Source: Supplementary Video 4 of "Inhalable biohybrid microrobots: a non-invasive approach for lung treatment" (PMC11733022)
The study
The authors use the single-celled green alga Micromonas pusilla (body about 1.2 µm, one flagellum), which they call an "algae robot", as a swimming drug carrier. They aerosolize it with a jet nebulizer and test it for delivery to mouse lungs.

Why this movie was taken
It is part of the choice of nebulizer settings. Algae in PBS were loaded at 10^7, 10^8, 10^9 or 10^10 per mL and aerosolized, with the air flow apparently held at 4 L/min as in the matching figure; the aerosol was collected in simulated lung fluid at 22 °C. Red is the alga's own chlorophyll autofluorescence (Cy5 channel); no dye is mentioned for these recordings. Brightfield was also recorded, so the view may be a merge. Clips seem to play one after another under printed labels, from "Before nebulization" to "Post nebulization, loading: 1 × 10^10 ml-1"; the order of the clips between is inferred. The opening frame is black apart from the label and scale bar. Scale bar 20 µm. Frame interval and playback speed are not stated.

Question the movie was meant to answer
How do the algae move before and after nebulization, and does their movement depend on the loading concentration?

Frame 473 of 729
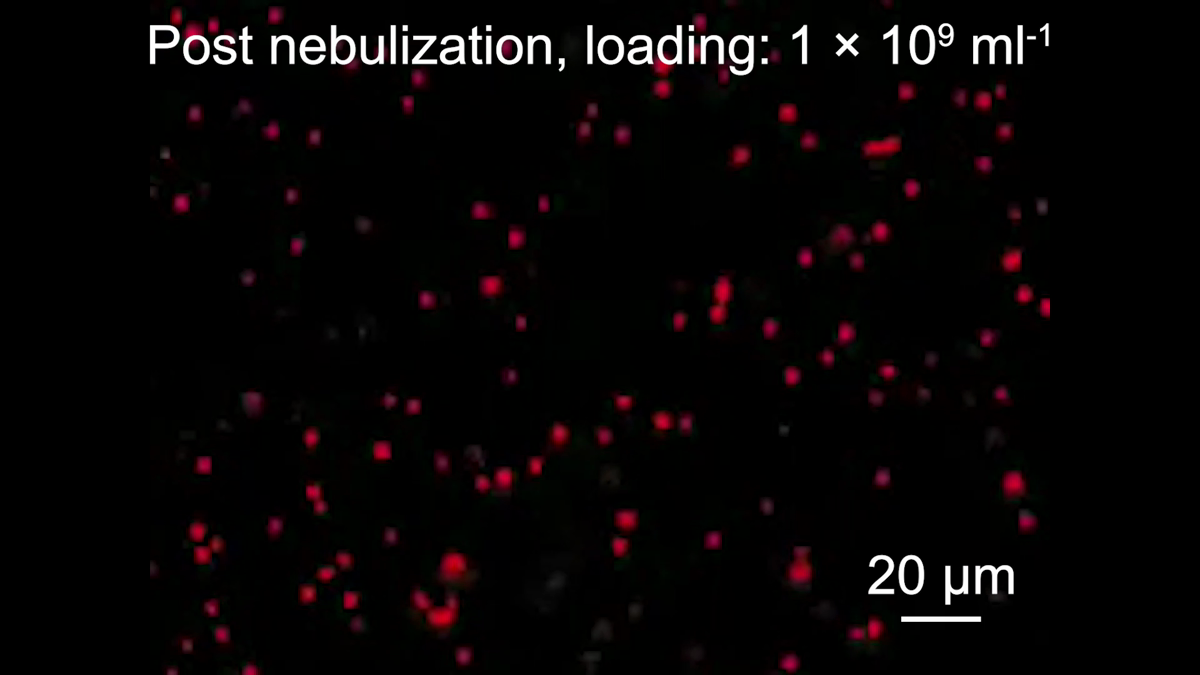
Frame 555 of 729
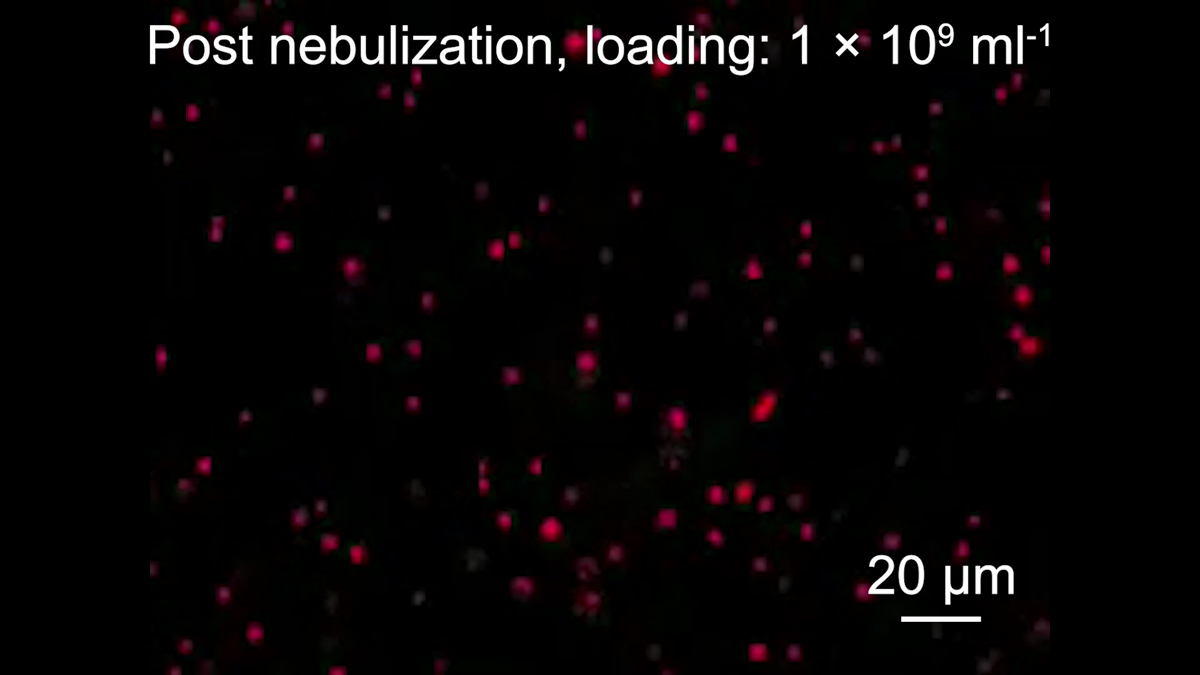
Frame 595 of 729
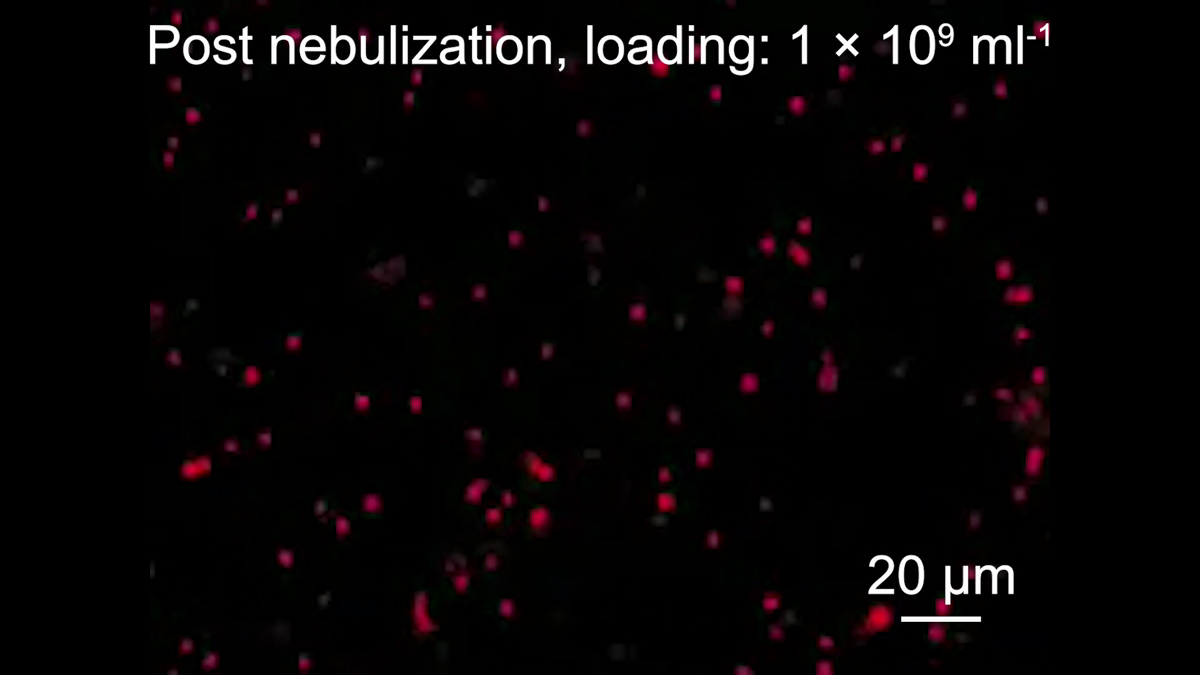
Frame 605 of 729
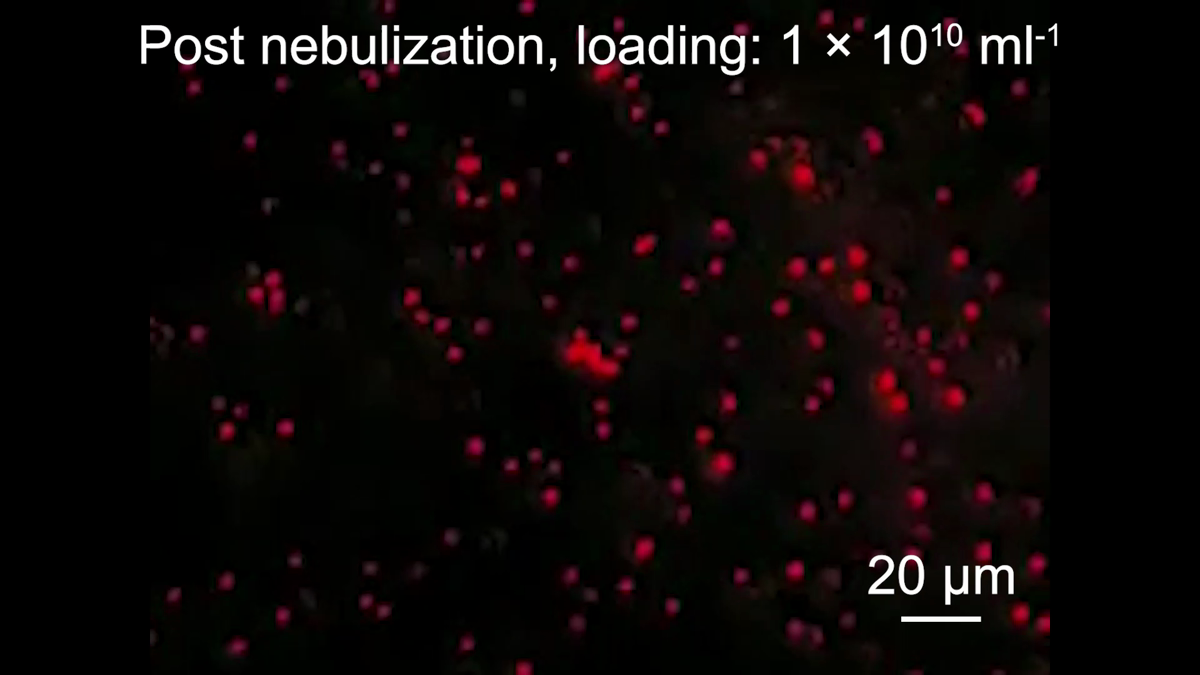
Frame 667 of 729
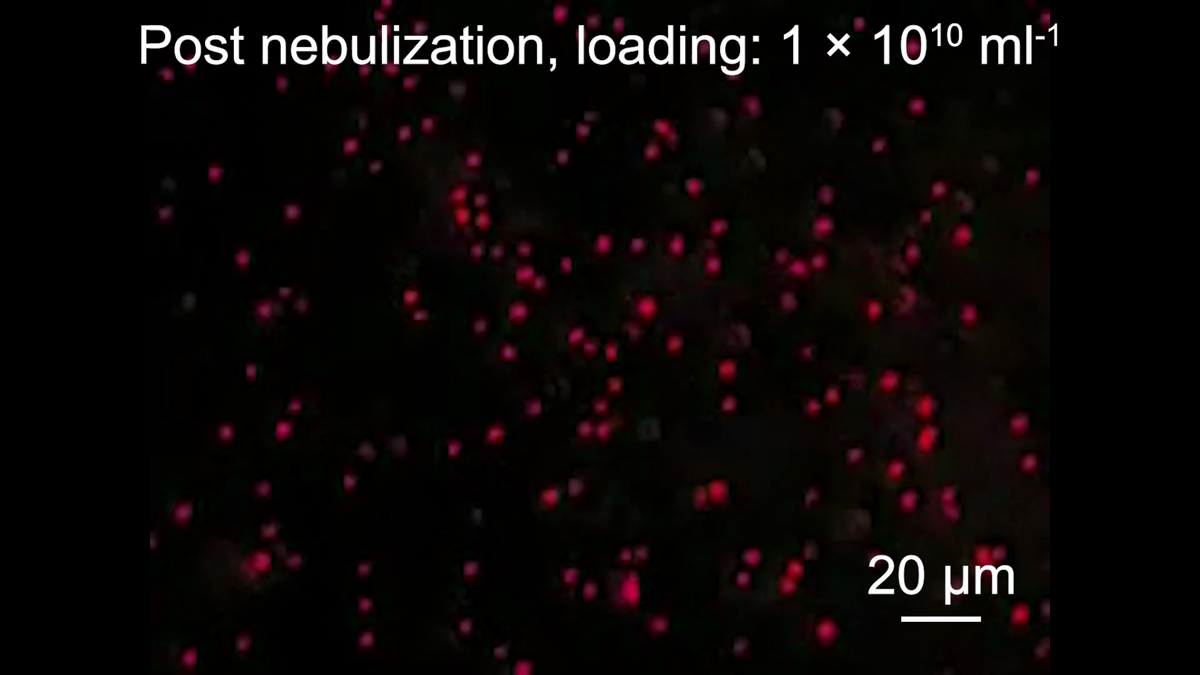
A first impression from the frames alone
High-loading cells take shorter steps and also wider, rarer circles. Steps fall from about 4.1-4.3 to 2.1-2.3 µm per two frames. At 10^9 the remaining full circles widen from about 9 to 14 µm, and nearly half of the followed cells barely move. From these numbers a turn takes about 14 frames before nebulization but about 40 at 10^9. At low Reynolds number, a slower beat with an unchanged waveform should slow a cell without changing its path shape, and slower playback would not change it either. Wider circles therefore suggest a different height, waveform or body load (inference). ATP loss alone does not explain them simply.

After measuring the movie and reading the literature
Slower high-load algae also trace wider circles
In the two high-loading clips the algae swim about 40% slower and their loops are nearly twice as wide, but loops as wide also appear in four other recordings of this study where swimming speed is near normal, so the wide loops need not come from slowing or from loading; their cause could not be tested.

What cannot be tested comes first: neither imaging height, flagellar shape, beat nor ATP can be measured in these movies, and each condition is a single field. The one height proxy I could run, spot diameter, does not separate straight from circling cells.

What is seen is clear. Before nebulization, and after it at 10^7 or 10^8 per mL, Micromonas swims in two ways: nearly straight runs, and tight circles of one handedness about 7-8 µm across. Only 12 of 97 circling tracks exceed 11 µm. At 10^9 it is 8 of 14, and at 10^10 11 of 16. Straight runs fade as well, leaving mostly medium arcs: 90 of 116 and 106 of 147 moving tracks, against 90 of 406 in the three early clips. Median steps fall from 4.2 to 2.4-2.5 µm per two frames and the non-swimming share rises from about a quarter to nearly half. Crowding is not the cause: superposed sparse clips, denser than 10^10, keep fast steps and tight circles. The observation therefore stands, with 10^9 resting on few circles.

The first reader argued that slowing or slow playback alone would not widen circles. That holds: coarser sampling leaves curvature unchanged, and within clips slower tracks are the tighter ones, opposite to the trend between clips. A published wall-swimming model also has curvature independent of speed.

The link to loading is not established. Wide circles occur at near-normal steps at 8 L/min (7 of 8), 10 L/min (8 of 11), in Video 8 at 0 h (15 of 17) and in never-nebulized cells in L1-Si (10 of 17), while never-nebulized cells in lung fluid circle tightly (4 of 72 wide). Slow and wide together repeats only in Video 8 at 2 h. Path width and speed vary separately.

A difference in surface distance or condition is my leading guess at about 35%, close to flagellar damage at 30%. Damage has a real point in its favour: within Videos 4 and 5, the four harsher clips are all wide and the four milder ones all tight. The L1-Si clip speaks against it, though its medium differs.

The paper plots speed, motile ratio, viability and encapsulation against loading, but I found no measure of path shape. At an assumed 30 fps these high-loading clips run at 36-37 µm/s, below the plotted means of about 52 and 45, so the fields are untypical or replayed slower. Two Video 5 clips are reused from this movie. Bacteria near surfaces show comparable speed and curvature classes. New here is only the description for Micromonas. Fixed height, stated frame rates and flagellar length would decide the cause.

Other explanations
1. Shear damage to the flagellum in harsh nebulization, about 30%. For: in Videos 4 and 5, 4 of 4 harsher clips (10^9, 10^10, 8 and 10 L/min) are wide and 4 of 4 milder or untreated clips are tight; the authors suggest flagellar damage at high flow; viability also falls with loading. Against: un-nebulized L1-Si has 10/17 wide circles; 8 L/min keeps 95% of control step. Flagella are not resolved, so untested.
2. Culture batch, medium, coat or temperature, about 20%. Video 8 is coated cells at 37 °C, Video 1 varies medium. Not separable.
3. Slower beat, ATP loss or slower playback alone as the cause of wide circles, under 5%: should not alter path shape (physical inference), and 4-frame sampling keeps the curvature (0.055 in both clips). ATP and beat were not measured. Playback stays open for SPEED: at an assumed 30 fps the clips give about 63, 64, 63, 37, 36 µm/s, against about 63, 58, 58, 52, 45 in Fig. 2b (some read by eye). Non-swimmer jitter could not act as a clock.
4. Crowding or tracking artefact, under 3%.
5. Rotational Brownian motion on slower cells: could bend straight runs but not widen one-handed circles (inference); untested.
Remaining about 7%: unnamed causes.

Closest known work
Nearest opened: PMC5155295 (passages), P. aeruginosa near glass and cells: tracks fall into speed/curvature classes whose proportions shift with the surface, and slower tracks are more curved, as within the clips here; differs in organism, reversals and known surface. PMC4438609 (passages), simulated E. coli: wall-circle curvature depends on gap, slip and geometry, not speed; same principle, bacterial model. PMC11733022 (source, passages opened): same clips, speed and motile ratio only. Not opened, openings only: PMC6333917, PMC4354980, PMC9586295. Searches gave no paper on Micromonas path curvature. Left as new: the description that Micromonas shows two path classes in some recordings and one class of wider arcs in others, separately from speed.

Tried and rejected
Spot diameter and brightness as focal-height markers: no difference between straight and tight tracks in the early clips, so height is not supported by measurement. Immobile-cell jitter as a clock: 6-10 cells in the fast clips, localization-limited. Magnification error: would shrink steps and circles together, but circles widen (inference). Reused Video 5 clips as replicates: rejected. First Video 1 run included label text and an eye-read bar; redone with text removed and a measured 100 px bar, same pattern. My first title said 'not from loading'; withdrawn, as loading is not excluded.

